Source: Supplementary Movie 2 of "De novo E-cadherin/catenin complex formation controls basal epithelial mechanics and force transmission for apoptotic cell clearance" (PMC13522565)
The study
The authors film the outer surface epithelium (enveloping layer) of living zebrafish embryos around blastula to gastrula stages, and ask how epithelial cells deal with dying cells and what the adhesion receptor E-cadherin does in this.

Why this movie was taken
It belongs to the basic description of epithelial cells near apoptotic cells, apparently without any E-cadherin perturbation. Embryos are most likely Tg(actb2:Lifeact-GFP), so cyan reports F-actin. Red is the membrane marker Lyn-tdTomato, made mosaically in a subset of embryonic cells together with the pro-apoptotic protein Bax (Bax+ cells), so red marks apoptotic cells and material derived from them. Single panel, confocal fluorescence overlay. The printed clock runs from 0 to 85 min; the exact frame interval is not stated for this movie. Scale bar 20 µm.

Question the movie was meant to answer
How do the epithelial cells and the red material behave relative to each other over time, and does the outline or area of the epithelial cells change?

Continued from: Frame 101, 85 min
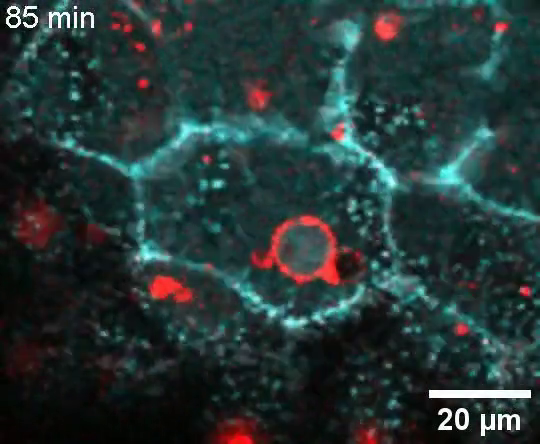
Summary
The enveloping layer seals the embryo with flat cells whose junctions are backed by F-actin. Other work shows that these cells engulf and push apoptotic particles. Here the sheet stays continuous while its load of Bax+ debris grows. At 0 min only small fragments lie within the central cell's outline. A body appears at 10 min, is about 8 µm wide by 11 min and shows a dark lumen by 15 min. A second appears as haze at 43–46 min, condenses at 48 min and is about 13 µm wide by 50 min. It looks up to 16 µm wide as it sweeps to and along the lower junction from 51 to 60 min, then meets the first. The two turn together at 60–61 min and remain joined to 85 min, while smaller pieces come and go. Both arrive with coarse Lifeact over them that thins or evens out within minutes, which may be closing cups, the remnants' own actin or apical overlap. No closed Lifeact cup is seen, so the bodies may be in phagosomes closed out of view, or in deep basal indentations. Similar Lyn-tdTomato rings inside a cell outline are labelled newly formed phagosomes in another movie of this study, which favours uptake but does not prove it here. The cell ends wider, after a transient upper bulge at 73 min.

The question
Debris moves relative to the cell, sometimes quickly and over several micrometres, and two large bodies end up held together within its outline. The authors' paired outlines answer the area question for each arrival: about 1,230 µm² before (8 min) and 1,240 after (15 min) the first body, and 1,250 before (46 min) and 1,290 after (53 min) the second. The cell therefore takes on both without a clear change in area. It does spread later: my tracings reach about 1,450 µm² by 80–85 min, some 13% above 53 min, most of it after about 60 min. The start is less certain, since the lower right corner is faint before 20 min. The delay argues against the arrivals causing the spreading at once. Enveloping-layer cells normally thin and widen during epiboly (PMC8034978), which could explain it, and focus may contribute. One cell in one plane cannot prove uptake, nor does it test E-cadherin.

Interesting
The two large bodies differ inside. Lifeact in the older one's centre starts near the cytoplasm's level at 10–11 min, is below half of it by 15 min and about a fifth or less by 43–46 min, with a brief rise at 26 min that is probably focal. Its width hardly changes, and Lyn-tdTomato in the centre falls less. The newer body keeps an even, Lifeact-containing fill, nearly steady from 53 to 85 min. The older one might be an acidified phagosome, since acid quenches GFP but spares many red proteins (PMC11864615), or a remnant that lost its contents. The difference is clear; its cause is a guess. A pH reporter, lysosome marker and z-stacks would test it.

The large bodies join and turn by 30–40° at 60–61 min, in the sense expected of rolling along the lower junction, then stay together. Dead remnants may adhere to each other or share one compartment. I am fairly sure of the association, less of its nature. Phagosome-membrane markers and volume imaging would separate these; blocking actin would test what drives the motion.

Debris recurs near the upper right vertex (about 13–15, 41 and 85 min), with broad Lifeact ribbons beside it at the end. Multicellular junctions may be preferred sites for contact or passage. Confidence is low, as chance and focus could explain it. Mapping many tracked particles against vertices in 3D would test this.

